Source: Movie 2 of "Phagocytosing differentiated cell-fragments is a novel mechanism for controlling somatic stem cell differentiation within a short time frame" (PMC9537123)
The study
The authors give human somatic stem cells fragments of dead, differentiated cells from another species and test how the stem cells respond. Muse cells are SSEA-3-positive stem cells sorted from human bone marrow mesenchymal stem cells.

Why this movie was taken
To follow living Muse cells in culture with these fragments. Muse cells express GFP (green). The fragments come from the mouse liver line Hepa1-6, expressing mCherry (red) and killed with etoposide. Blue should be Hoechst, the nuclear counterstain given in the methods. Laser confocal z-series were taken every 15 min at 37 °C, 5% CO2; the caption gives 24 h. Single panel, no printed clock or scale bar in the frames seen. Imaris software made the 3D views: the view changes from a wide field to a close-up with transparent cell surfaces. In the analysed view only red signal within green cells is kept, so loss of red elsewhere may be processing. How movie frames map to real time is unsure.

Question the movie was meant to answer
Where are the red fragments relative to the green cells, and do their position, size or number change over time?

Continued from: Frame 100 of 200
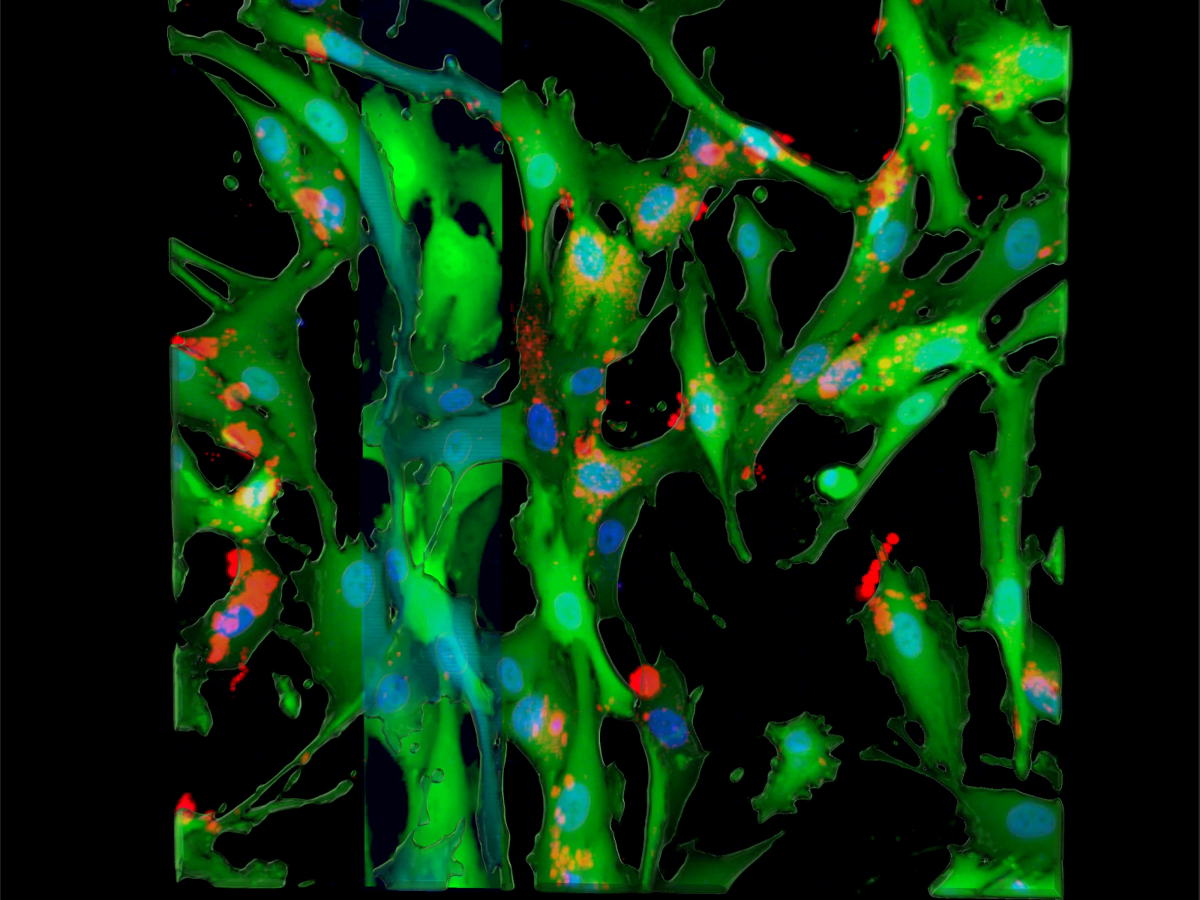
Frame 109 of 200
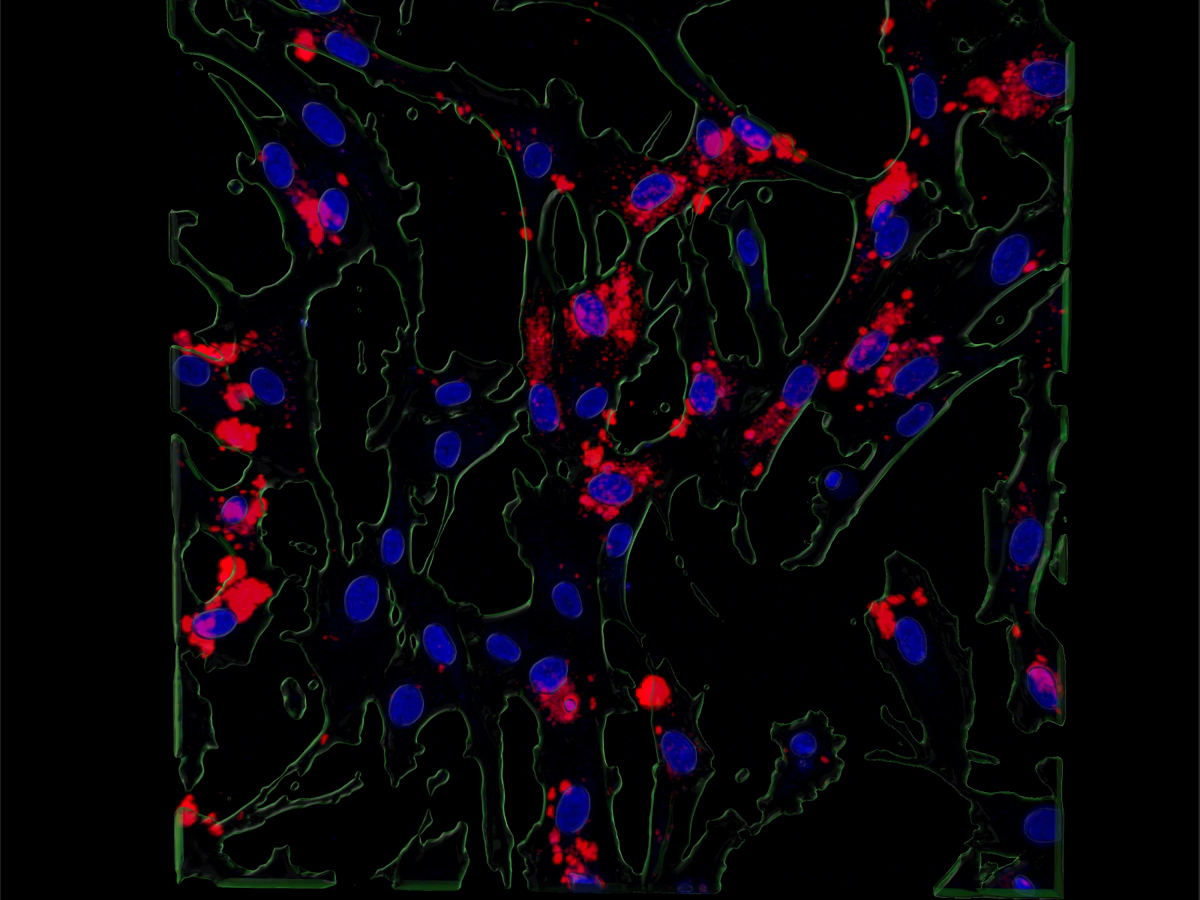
The Muse cells stop moving soon after this interval begins and are then held at one moment: nuclei and fragments keep their places while the GFP-filled cytoplasm is made transparent. The fading GFP is therefore rendering, not cell loss. Just before that, the heavily loaded bright cell and its fine mCherry cloud had advanced together, so the puncta still travel with it, as phagosomes would. It now lies against the thin dim cell, whose GFP is about a third as bright. The elongated cloud of puncta sits entirely on the dim side of that step, so it belongs to the thin dim cell.

The exposed interiors show uneven loading. Some cells have dense puncta around the nucleus, and others hold almost none, so capture probably depends on local encounters with debris. Puncta projected over nuclei could lie above or below them, so nuclear entry is not shown. One lump beside a nucleus contains a small Hoechst body, probably mouse DNA.

The rounded cell's nucleus is small and compact, which favours detachment or death over mitosis. Beaded debris outside a lower cell is gone while the cells are still moving, so it drifted away. mCherry outside the cells, including the large round fragment, is still displayed, so nothing has yet been filtered out.

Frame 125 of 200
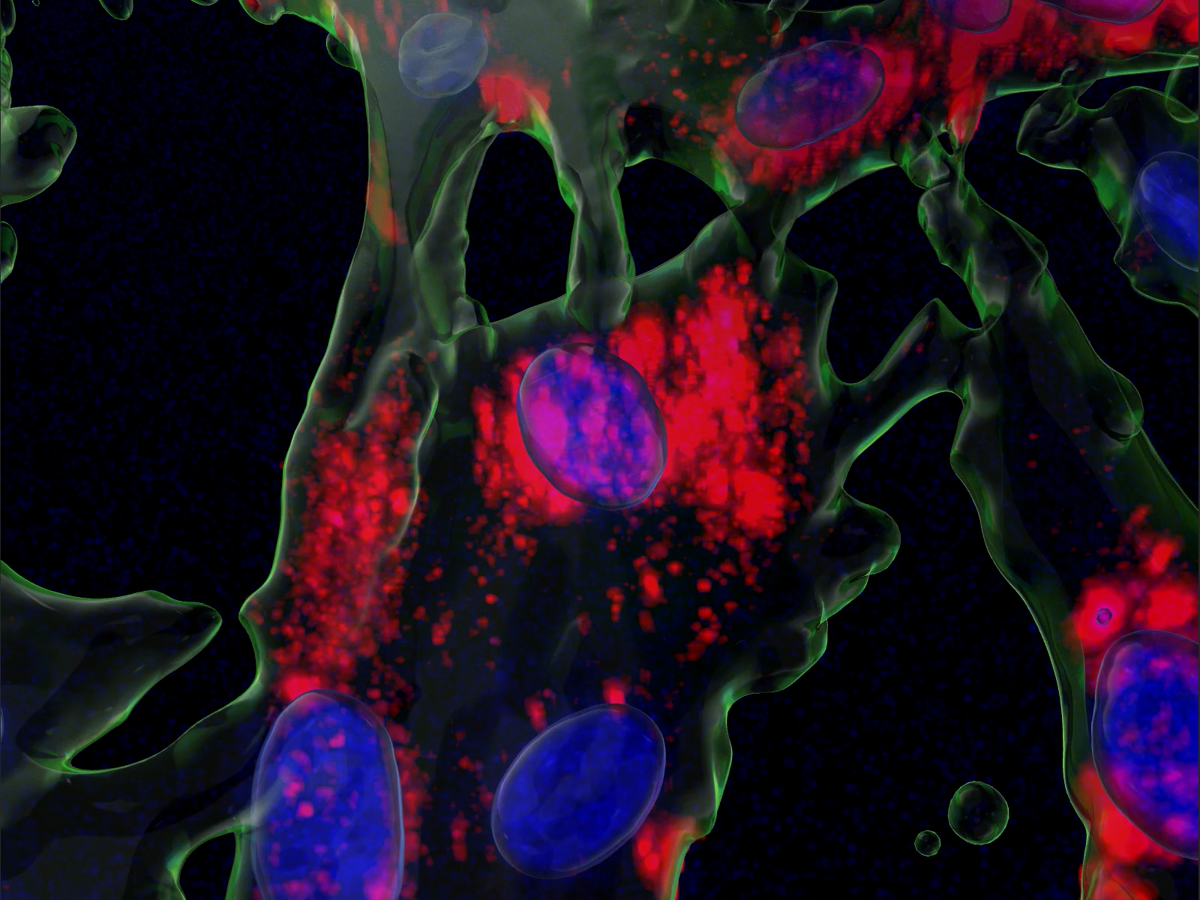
The Muse cells are still held at a single moment, and the view moves in, so nothing here shows movement or digestion. As it does, mCherry outside the GFP surfaces is filtered away: the large round fragment suddenly loses about half its outline, cut along the margin of the cell it touches. The loads around nuclei barely change, and about nine-tenths of the bright mCherry remains. Cargo enclosed by cells should survive in this way, whereas coarse pieces are trimmed where they protrude.

The closer view also strengthens the case for uptake. Fine puncta fill the space inside the GFP-defined boundary, densest beside one nucleus and thinning toward its neighbours, while an elongated cloud lies to one side of another nucleus. Many separate phagosomes or lysosomes clustered near the microtubule-organising centre would look like this, though no marker identifies the compartment.

Several nuclei share one continuous GFP surface, so the scattered puncta between them cannot be assigned to one cell. A second lump, pressed against a nucleus, encloses a tiny Hoechst body, probably mouse chromatin in an apoptotic fragment. mCherry seen through nuclei may still lie above or below them.

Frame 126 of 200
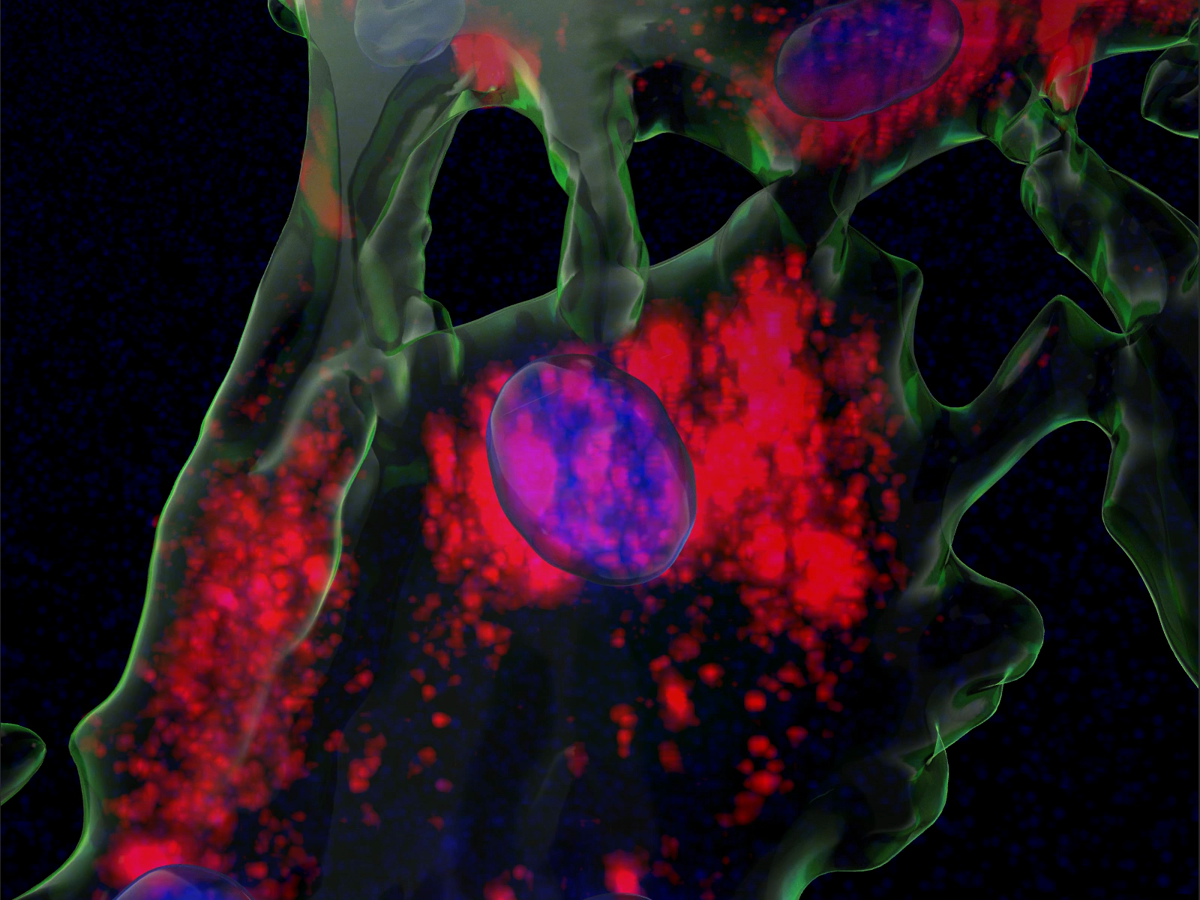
The Muse cells show no biological change here. The same puncta keep their neighbours and spacing around the same nuclei while the view moves closer and tilts, so the apparent growth of the mCherry clouds is magnification, not new uptake.

The new angle helps with ownership. A ridge in the GFP surface runs along the elongated cloud, separating much of it from the heavily loaded central cell. This cloud therefore probably belongs to the spindle-shaped cell whose nucleus lies at its lower end. The ridge fades downward and some puncta lie beyond it, so the sparse cargo between the two cells still cannot be assigned.

Cargo also differs in texture: the elongated cloud is made of separate small grains, whereas around the central nucleus grains merge into dense masses. Crowded or fusing phagolysosomes could produce such masses, but so could unresolved overlap in depth. mCherry still shows through the central nucleus, without proving that any lies inside.

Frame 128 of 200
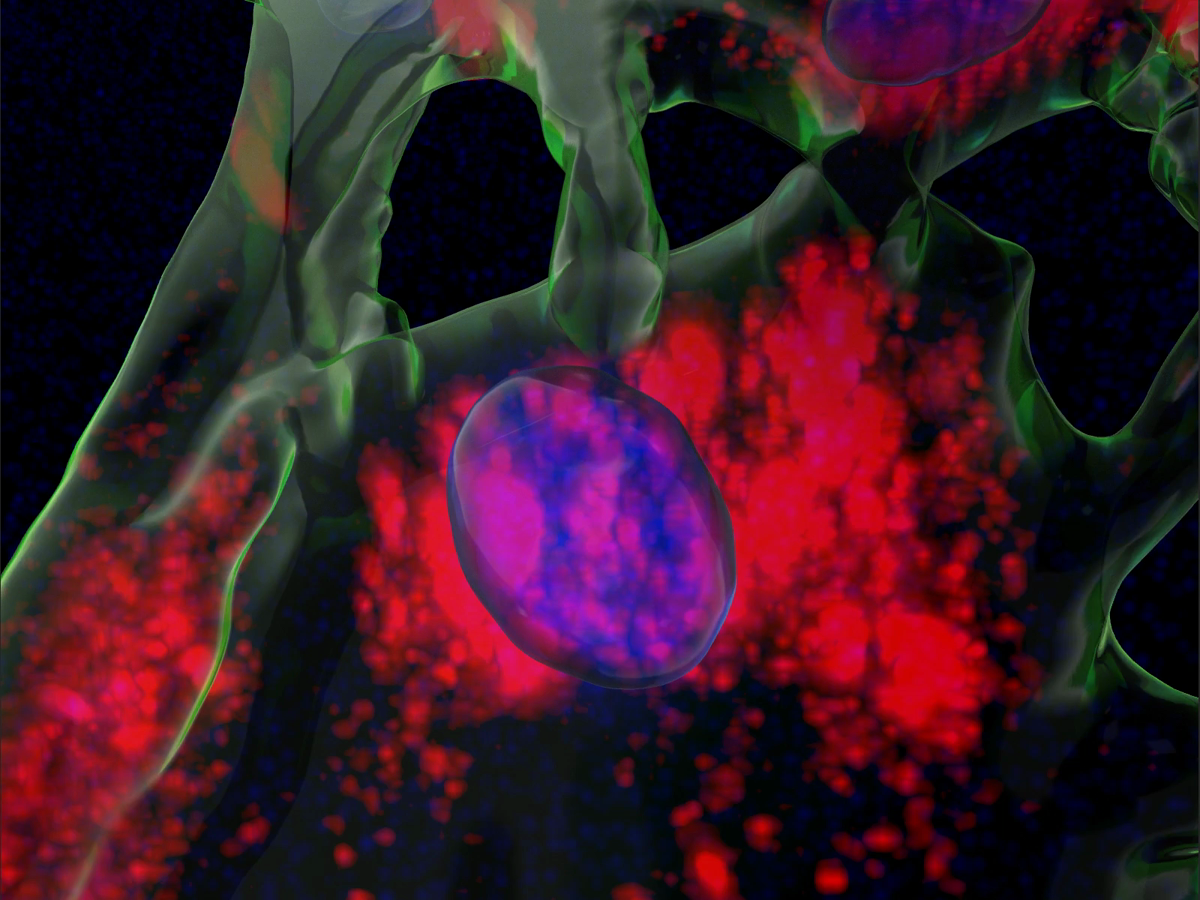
The Muse cells are still held at one moment: every punctum keeps its place relative to the nuclei while the view closes in, so no uptake, transport or digestion can be read from this interval.

The closer view strengthens the assignment of cargo to two cells. A strip almost empty of mCherry now separates the upper part of the elongated cloud, bounded by its GFP ridge, from the central cell's cargo. The central cell's load is lopsided, with its largest masses on one flank of the nucleus and only scattered puncta further out. Phagolysosomes gathered near an off-centre microtubule-organising centre would probably look like this, but no marker shows that centre.

The mCherry patch at one side of the nucleus meets the mass just outside it, which favours cargo passing over or under the nucleus. Many grains look drawn out in one direction, possibly axial blur in the tilted stack, so the dense masses may overstate phagosome fusion. Faint Hoechst tints within them could be mouse DNA or background.

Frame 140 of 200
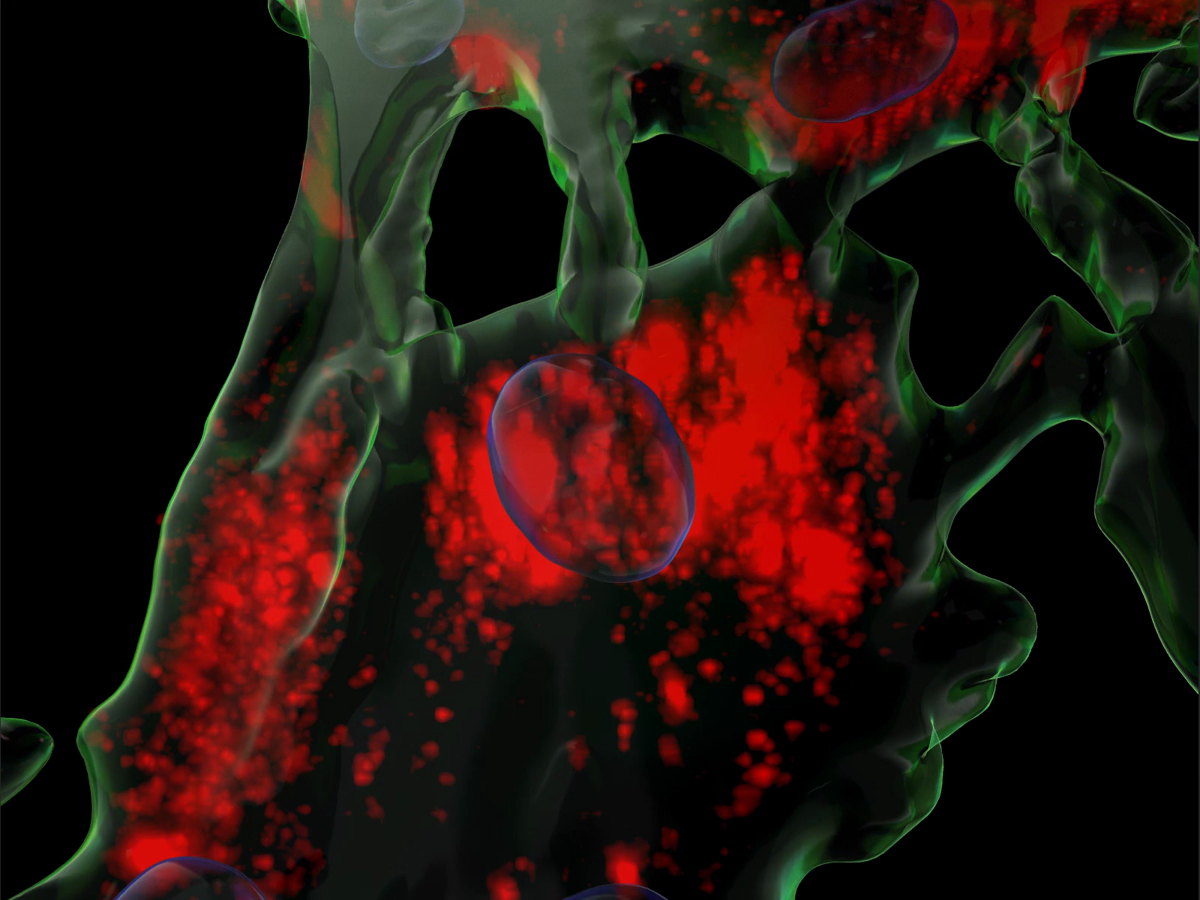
The Muse cells are still held at one moment. Every mCherry mass and punctum keeps its place around the nuclei as the view moves in and then backs out. The Hoechst signal disappears at the end while the nuclear outlines stay, so the channel was switched off and no DNA was lost.

The wider view shows how cargo is distributed within the central cell. mCherry is dense beside the nucleus and sparse further out, and the lobed outer margin and thin bridges to neighbours are nearly empty. Inward transport of phagosomes, with actin-rich edges excluding organelles, would probably produce this. The elongated cloud runs down to its own nucleus, supporting its assignment to the spindle-shaped cell.

Without Hoechst, the mCherry across the central nucleus appears as patches and streaks much like those outside, which fits cargo above or below it, though depth is unresolved. The faint Hoechst tints I noted resemble speckle that also covered cell-free ground, so they are weak evidence for mouse DNA.

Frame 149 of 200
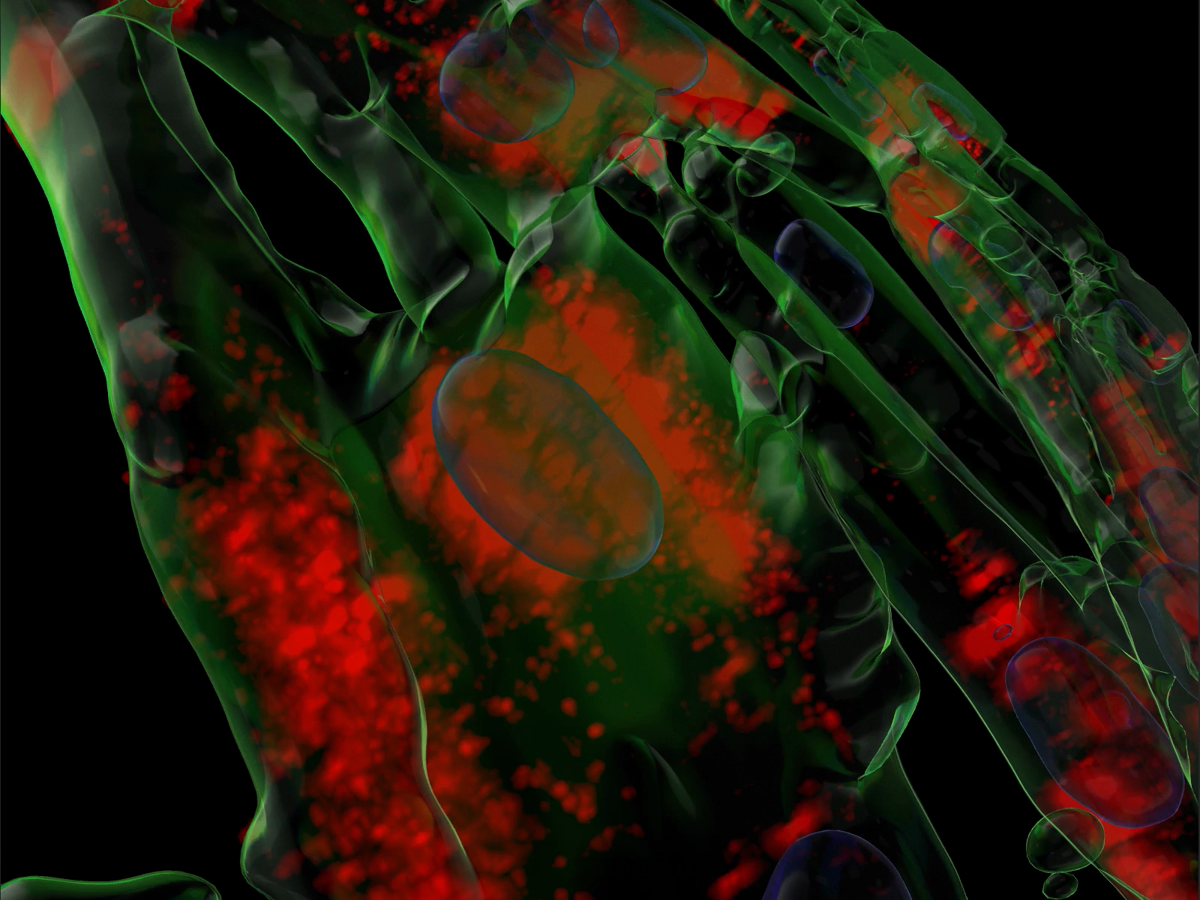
The Muse cells are still held at one moment. The view swings to a steeper angle, so loaded cells sliding into view are not arriving, and the GFP veil spreading over the central cell is not new expression. The veil deepens only as the angle steepens, so it is no evidence that cargo is enclosed. What persists is the arrangement: mCherry around the central nucleus stays within the cell's GFP-edged outline from this side too, which fits uptake, although filtering out outside mCherry builds some of that into the view.

Loading is uneven among the neighbours too: one elongated cell packs mCherry around its nucleus, while a nearby nucleus has almost none. Different encounters with debris, or different capacity for engulfment, could explain this.

The tilt shifts the GFP ridge across the elongated cloud, leaving some puncta on its far side. A border on the upper surface of the cell sheet would be displaced like this when tilted, so the ridge can still mark the edge between the two cells. Cargo in the newly visible cell looks banded, probably from z-sampling, which supports caution about dense masses being fused phagosomes.

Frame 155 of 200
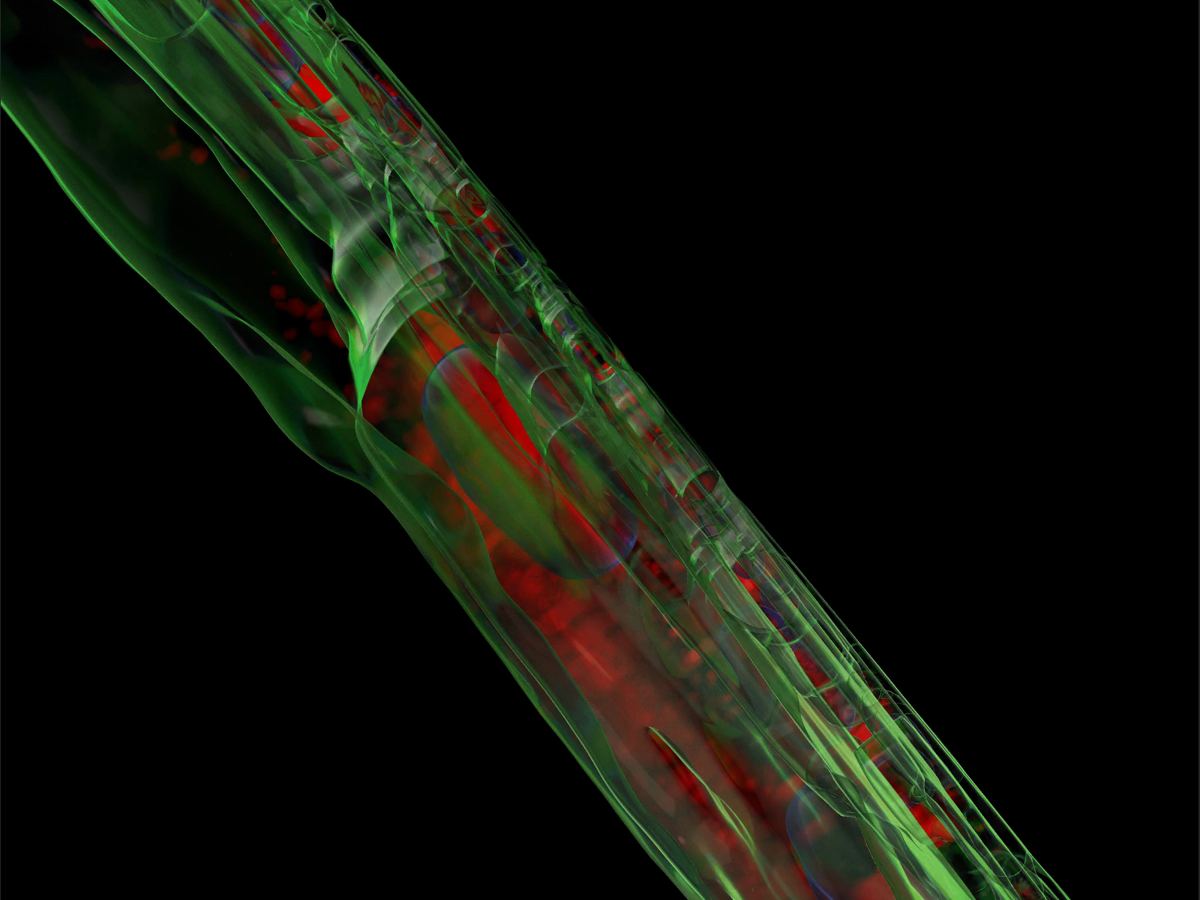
The Muse cells are still held at one moment. The view turns almost edge-on, so the crowding of nuclei and cargo into a narrow band is foreshortening, not contraction or loss. From this angle the cells form a thin sheet, as spread, adherent cells should, and mCherry lies between GFP-defined surfaces along it. That is the arrangement expected of cytoplasmic phagosomes, although filtering to signal within GFP prevents it from excluding cargo on the cell surface.

The mCherry across the central nucleus narrows from a broad patch to a strip along one side, leaving much of the nuclear outline filled with GFP haze. Cargo layered against one face of the nucleus would probably look like this, which favours a perinuclear position over nuclear entry, but the transparent nucleus also shows whatever lies behind it.

The GFP veil slides off the central cargo and over the elongated cloud before fading, as a viewing-angle effect would.

